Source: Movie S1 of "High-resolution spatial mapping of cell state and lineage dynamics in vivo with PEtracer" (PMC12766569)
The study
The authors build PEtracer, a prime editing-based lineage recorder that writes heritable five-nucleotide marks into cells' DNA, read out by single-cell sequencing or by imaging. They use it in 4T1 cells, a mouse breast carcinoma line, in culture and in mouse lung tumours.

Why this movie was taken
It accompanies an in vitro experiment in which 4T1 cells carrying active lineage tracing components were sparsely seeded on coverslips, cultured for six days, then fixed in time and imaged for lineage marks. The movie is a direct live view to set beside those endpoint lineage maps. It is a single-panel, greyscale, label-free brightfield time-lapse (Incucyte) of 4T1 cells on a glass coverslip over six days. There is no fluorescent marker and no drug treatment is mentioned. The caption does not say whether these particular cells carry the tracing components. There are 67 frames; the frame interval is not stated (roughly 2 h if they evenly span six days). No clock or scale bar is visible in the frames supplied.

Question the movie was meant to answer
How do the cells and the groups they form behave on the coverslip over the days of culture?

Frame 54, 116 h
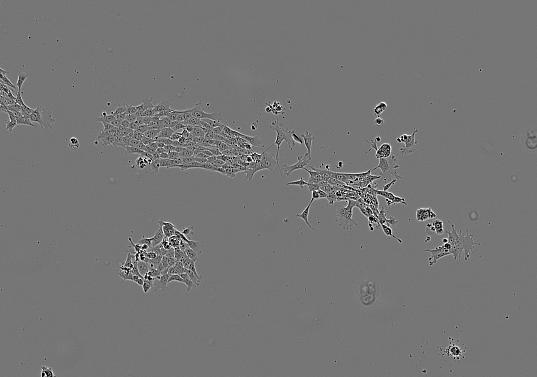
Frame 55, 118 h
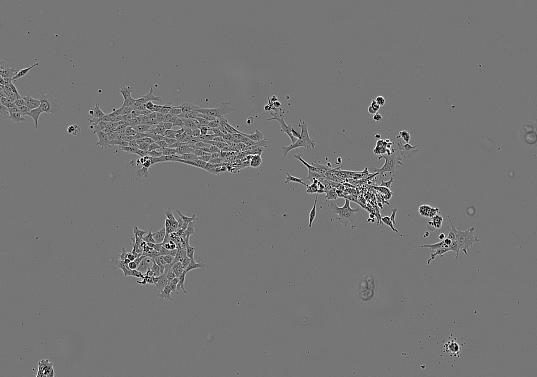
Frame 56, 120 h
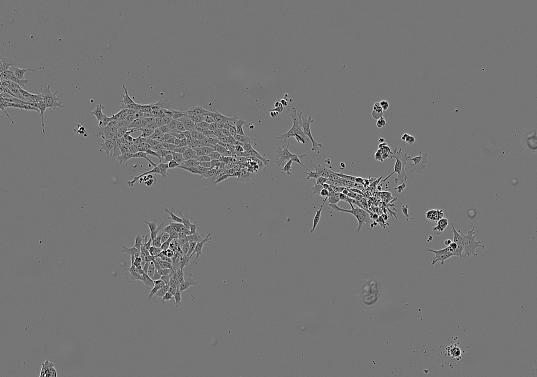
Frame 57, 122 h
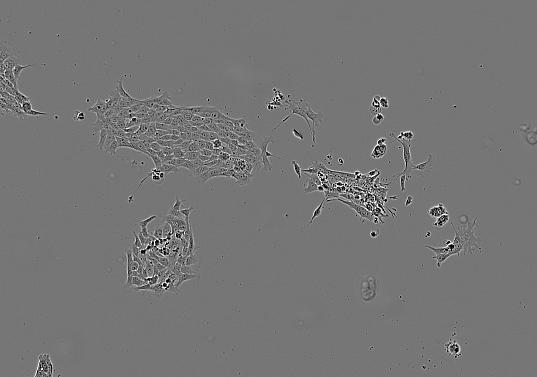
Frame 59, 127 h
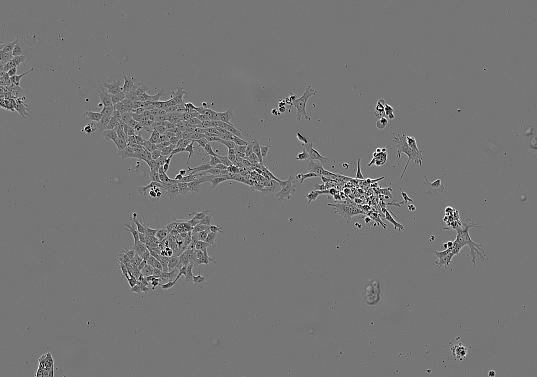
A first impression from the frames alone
Granular breakdown appears to spread through the central island from its right side toward the left. Seen: around 113-116 h rounded, granular texture is concentrated at the lower-right strand, where a detached lobed body had just regained contact. It covers the right half by 118-122 h and most of the core by 137-144 h. Spindle and arm cells at the left and lower edges stay extended longest. The notes record a granular core but not this directional progress. Inference: death may pass from neighbour to neighbour, as in propagating ferroptosis or toxic spillover, or cells may share a dose gradient or a vulnerable clone. Contraction and piling-up, which also raise contrast, are a real alternative. If lineages are patchy inside the island, spreading death would remove whole branches before fixation.

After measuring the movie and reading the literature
One cancer-cell island breaks down; spread unproven
In 1 of 3 islands of mouse breast cancer cells in one movie, the core turned lastingly granular over about a day; it started earlier on average on the right, but a second patch appeared at the left edge, so a death front moving leftward was not shown.

No dye, inhibitor, lineage readout or second movie exists here, so cell death and its cause cannot be tested. The one test that could be run, for a moving front, came out against a dominant leftward sweep.

Three large islands of 4T1 cells grow in this movie. In one of the three, the central one, the middle becomes a dense mass of small high-contrast bodies from about frame 53 (about 113 h) and stays so to the last frame. Strongly textured area goes from 8-25% before frame 54 to 29-44% afterwards, while the top-left island stays at 3-10% from frame 48. The rise survives normalisation for field contrast. The breakdown is therefore local and lasting. Two measurements warn against equating texture with death: the same island showed an equally granular episode at frames 48-49 that reversed, and its density of dark bodies was then just as high.

Direction is weakly supported. Onset is on average earlier on the right in every setting tried (correlation -0.29 to -0.49). But the order is not smooth: with the less restrictive onset definition, the left edge (frames 55-56) turns before the zone beside it (frames 57-58), matching a separate rounded group seen at the left at frame 55. Smooth random maps gave trends as strong in 3-37% of cases; only 2 of 24 tests fell below 0.05. The same test detects a front that sets at least 70% of the timing in 99-100% of simulations, but often misses one that sets 30%. After frame 57 the left boundary stops, and the later leftward drift comes from the right edge withdrawing. Extended cells remain on the right, lower right and left. The suggested trigger, a lobed body, is replaced by an extended spindle one frame later.

The best reading is asynchronous loss of cells in one weak island, with debris kept on its core. Pure contraction is less likely, since the window area barely changes, but is not excluded. In the low-left island, clumps sit beside cells that stay flat, so such clumps need not harm neighbours. Published ferroptotic waves are probably too fast to match; slow contact spread or kin-shared fate remain untested.

The source paper uses the movie for intermixing and movement. The passages, Fig. 3 and the Fig. S8 legend do not mention this collapse; the Fig. S8 image could not be opened.

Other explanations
1. Contraction or piling-up with little death (about 20%). For: the patch's right edge withdraws about 12 px; the frame 48-49 episode reversed. Against: island area inside the fixed window hardly shrinks (5688 px at frame 53, 5387 at 67, though neighbours enter the window); the late core stays granular for 14 frames with loose debris.
2. Neighbour-to-neighbour spreading death (about 8%). For: right-earlier tendency in all settings. Against: not monotonic, p mostly above 0.05, a dominant linear front should have been detected, stalled left boundary, extended cells beside the core. A ferroptotic trigger wave at 5.5 micrometres/min covers about 700 micrometres per 2.2 h frame, so it would probably cross the island within one frame (frame interval and scale are inferred). Slow contact spread or non-linear spread from several foci is not excluded.
3. Shared vulnerability of a clone or sub-clone (about 9%). For: related cells have correlated death times under cisplatin. Untested here.
4. Focus or contrast artefact (about 3%). Field contrast fluctuates, but the late rise survives normalisation.
A dose gradient in the medium is disfavoured, not tested: flat cells of the neighbouring sheet touch the core at frames 63-67.

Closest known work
Nearest: PMC11947162 (opened, passages): contact-dependent spread of ferroptosis after GPX4 loss in HEK293/HeLa. Same: death passing among touching cells is the proposed process. Differs: induced, dye-verified, contact shown to be required. Left as new here: only a description of one undrugged 4T1 island becoming granular beside two intact ones, with no spread shown.
PMC11639682 (opened, passages): ferroptotic trigger waves, constant 5.5 micrometres/min in erastin-treated RPE cells; cells without erastin showed no ROS rise.
PMC6299096 (opened, passages): sister and cousin death times correlate under cisplatin, not through proximity.
PMC12528690 (opened, passages): apoptotic cells retract and leave membrane remnants; similar morphology, no spread across an island.
PMC5522224 (opened, passages): 4T1 clones differ in drug response.
PMC8007748 (abstract only): death passes from ferroptotic to nearby cells.
No report of an undrugged 4T1 island breaking down beside intact ones was found, in title and abstract searches of open papers only.

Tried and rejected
Rod template as fiducial (scores 0.1-0.3 in nearly all frames). Threshold islands (merge with rims and each other), replaced by fixed windows. Frame-to-frame patch correlation for static debris: 0.14-0.20 in the core and about the same in the other islands, so uninformative. Dark-body density: separates islands but not the late phase from the reversible frame 48-49 episode. Block-level p values for direction (0.000-0.24) ignore autocorrelation, replaced by smooth surrogates. Sustained-onset maps drop pixels lost at the retracting edge, so the test was repeated without that requirement; that version removed the apparently smooth right-to-left ordering at the left end. No conversion to micrometres, as no scale is given.

